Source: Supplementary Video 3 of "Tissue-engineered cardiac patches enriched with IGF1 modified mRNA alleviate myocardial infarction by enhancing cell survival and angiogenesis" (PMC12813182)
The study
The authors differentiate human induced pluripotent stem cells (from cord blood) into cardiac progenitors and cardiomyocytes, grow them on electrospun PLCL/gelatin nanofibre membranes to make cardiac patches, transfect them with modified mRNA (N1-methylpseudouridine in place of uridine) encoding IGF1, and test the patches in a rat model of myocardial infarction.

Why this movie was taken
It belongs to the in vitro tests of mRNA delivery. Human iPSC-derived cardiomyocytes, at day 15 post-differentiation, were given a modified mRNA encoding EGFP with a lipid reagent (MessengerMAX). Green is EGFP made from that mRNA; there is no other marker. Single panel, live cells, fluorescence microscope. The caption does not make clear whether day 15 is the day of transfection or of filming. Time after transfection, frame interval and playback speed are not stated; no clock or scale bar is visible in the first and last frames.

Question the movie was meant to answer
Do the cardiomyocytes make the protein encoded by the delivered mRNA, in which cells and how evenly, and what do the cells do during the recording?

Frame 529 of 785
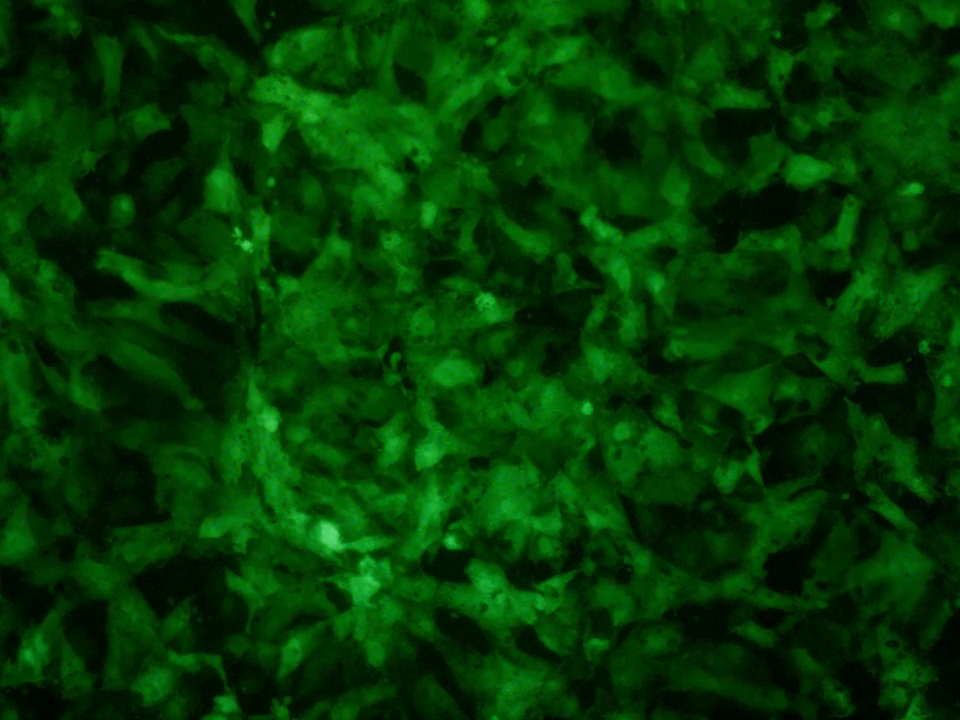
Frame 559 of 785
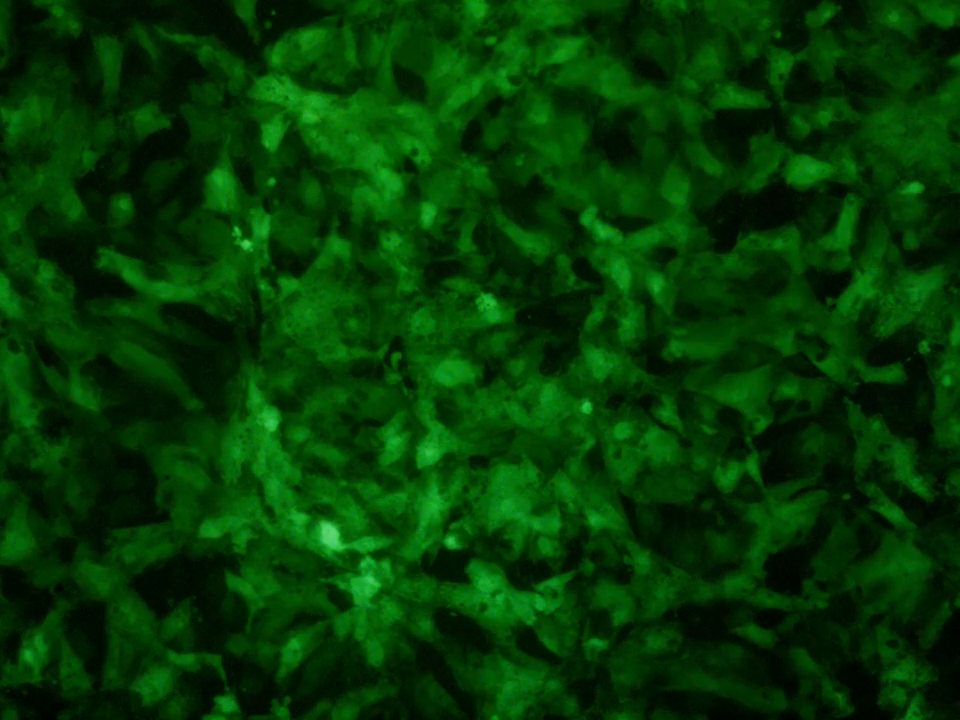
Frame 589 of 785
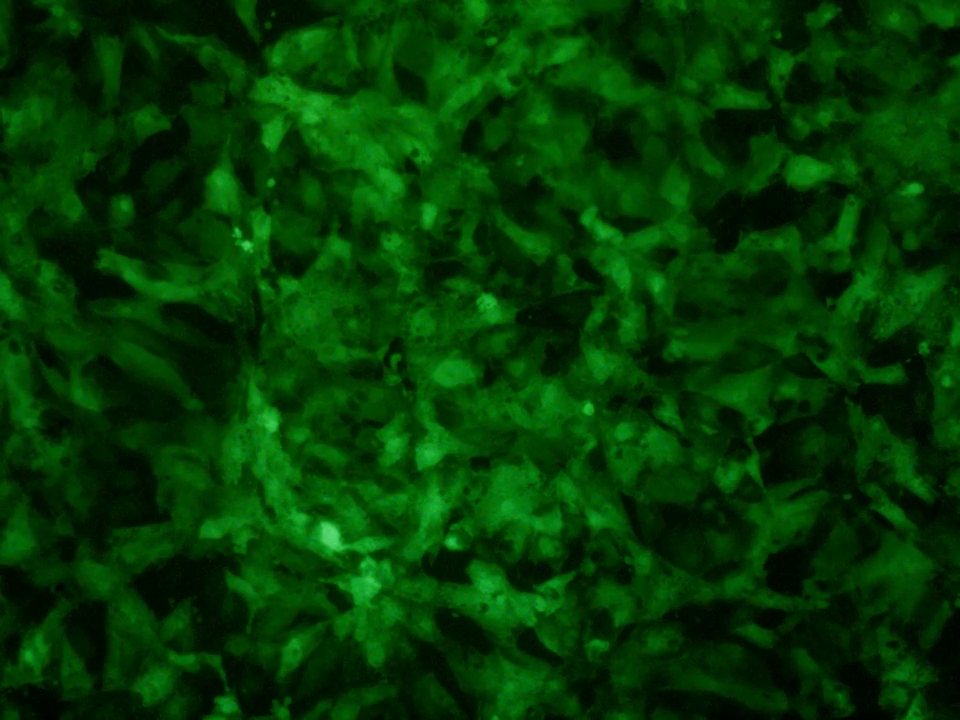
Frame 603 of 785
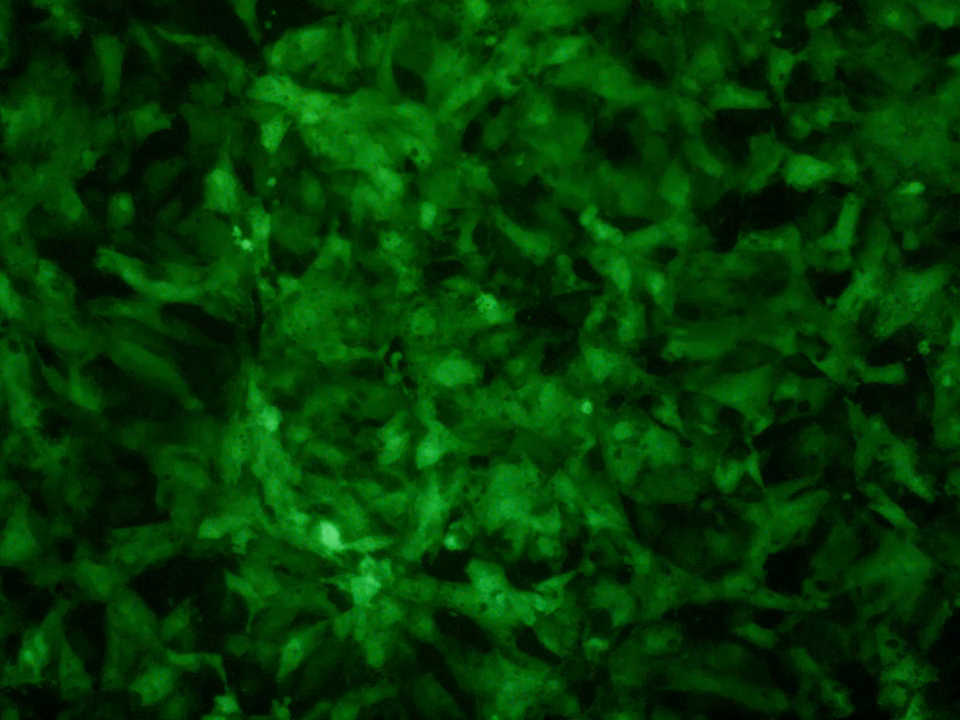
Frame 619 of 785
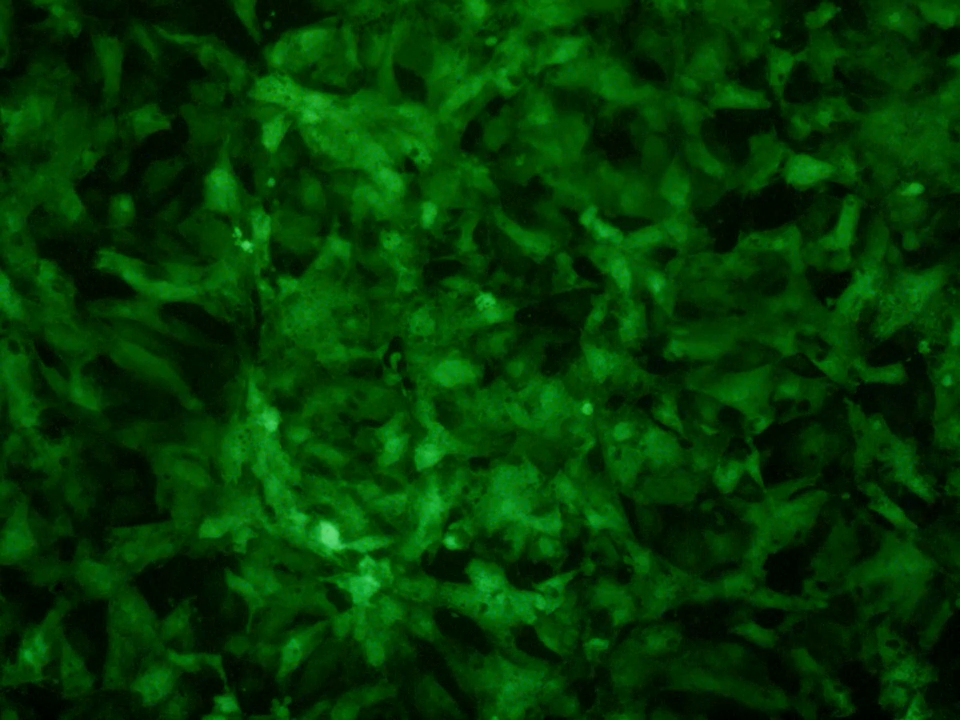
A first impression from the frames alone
A cell reverses direction within a single contraction while the angular bright cell peaks late. In the beat near frame 589, the notes record that the small round bright cell is first drawn away from the angular bright cell, then turns back while the layer as a whole is still contracted (about frames 589 to 603). The angular bright cell peaks about ten frames after the early-moving tissue, roughly a quarter of the 44-frame cycle. The summary reports the same order in all 17 beats that could be timed. One simultaneous twitch in a uniform elastic sheet would move each point out and back along one path, so a mid-beat reversal suggests a tug-of-war between patches with different onset or duration. Candidates are slow conduction across weakly coupled cells, patches with longer action potentials (mixed phenotypes or maturity), or a non-myocyte patch that is stretched passively and recoils late. The fixed order is seen in the frames; the cause is inference.

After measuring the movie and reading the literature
One heart cell turns back within each beat
In one beating sheet of human stem-cell-derived heart cells, a small round cell moved one way at the start of all 17 timed beats and turned back before the beat ended, probably because neighbouring patches shorten at different times, a kind of uneven contraction already known for such sheets on rigid dishes.

What cannot be tested comes first. EGFP reports neither voltage, calcium nor cell type, no other movie resolves single cells, and the support under this layer is not stated where I read. The cause below is therefore inference; the motion is seen.

The movie shows one layer of human stem-cell-derived cardiomyocytes filled with EGFP, beating every 44.3 file frames. A tracker that recovers synthetic shifts to about 0.015 px shows the round cell moving 1.3 px to the right two frames after half-rise of the beat, then swinging up and left to an opposite extreme at +18 frames. Its horizontal motion changes sign in 17 of 17 beats; the two excursions differ by more than 90 degrees in 16 of 17. In the named beat it is turning back by frame 591 and is on the other side by frame 603, while the field as a whole is still contracted. The order round, speckled, angular holds in 17 of 17.

Three measurements shrink the claim. The whole field shares a small biphasic shift; without it the round cell makes a sharp turn, typically 104 degrees, above 90 in 15 of 17 beats. The gap to the angular cell widens by only 0.39 px before closing by 1.5 px, so "drawn away" is slight. And the share of field sites with a strong opposite excursion falls from 26% to 14% after the same correction.

Strain maps show discrete foci that shorten on different schedules. The focus right of the round cell starts and relaxes first. The focus near the angular cell follows it in 16 of 16 beats, by about six frames at onset, at three smoothing scales. A third focus, up and left, lags less reliably. The round cell lies between them. Mechanical competition between neighbouring patches is my best explanation, about 75%. A two-focus fit agrees (R2 0.97), but other pairs fit nearly as well, so it is not proof.

Why the foci differ is open. A smooth conduction wave alone is unlikely, since first motion shifts by only about two frames across the field. Late activation, longer action potentials, different attachment and non-myocytes remain possible.

The source paper uses the movie only to show mRNA expression; its Fig. 5 plots no motion. PMC9299844 already described stable multiphasic contraction in such monolayers on rigid surfaces despite identical action potentials. What remains new is one cell's vector path, not a principle.

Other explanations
1. Slow conduction as the sole cause, about 8%. For: L lags E in 16 of 16 beats. Against: first motion changes only about 2.4 frames across the field width and 2.2 across its height. Mechanical onset is not electrical onset; frame rate unknown; untested.
2. Late-activated or longer-action-potential patches (mixed phenotype), about 20-25%, as the reason the foci differ (compatible with the main explanation). For: L rises late with almost no pre-stretch, about -0.2% against a 3-6.5% peak. Against: PMC9299844 saw multiphasic motion with uniform action potentials. No voltage or calcium here.
3. Passive non-myocyte patch recoiling late, about 10% as main cause. For: a stretched region near (600,560) early in the beat; the paper gives just over 80% cTnT-positive cells. Against: E, C and L shorten rather than stretch. No marker. The round cell itself may be passive.
4. Stage vibration or whole-sheet shift, about 4% as the main cause, but a real contributor: the shared component (+0.33,+0.37, later about -0.14 px) is beat-locked, and removing it reduces the typical turn from 125 to about 104 deg.
5. Out-of-plane or focus change, about 5%: correlation at least 0.989 argues against; z not measured.
6. Video resampling, under 1% for the order (cells compared within the same frame), though repeated frames distort two beats.
These overlap and do not sum to 100%.

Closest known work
Nearest: PMC9299844 (opened). hiPSC-CM monolayers on glass/plastic show beat-to-beat constant multiphasic contraction, areas that contract twice beside areas that contract once, locally variable start and duration, despite identical action potentials; absent in single cells, detached sheets and soft gels; a model attributes it to contractile heterogeneity on stiff support. Same: local multiphasic motion, fixed pattern, dispersion of onset and duration. Differs, and all that is left as new: a vector path of one labelled cell between identified foci, rather than scalar motion on grid squares, in mRNA-transfected cells.
PMC7511828 (opened): motion vectors with field potentials; mechanical order need not follow electrical order; central regions may be passively stretched. No single-cell reversal in the passages read.
PMC6895104 (opened): image correlation of beating cardiomyocytes with multiple contraction origins and asynchrony measures; no single-cell reversal in the passages read.
PMC13574337 (search listing only): sarcomere heterogeneity in hiPSC-CMs on gels of different stiffness.

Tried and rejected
First template tracker locked at zero for early frames; replaced by a validated one. My first statement that the reversal exceeds 90 deg in every beat was narrowed: 16 of 17 raw, 15 of 17 after field-median subtraction. Two-patch fit as proof of E/C pulling rejected as non-specific. Isolating one connected patch that shares the round cell's path was inconclusive: 183 sites spread over 424-616 x 360-512 px, or background label. Local tracking in mmc2 failed; nothing is concluded from it. Beat-interval scatter (41-47 frames) may be frame-timing irregularity and was not interpreted. Smoothing-scale check of patch delays run and passed for L, weaker for C.

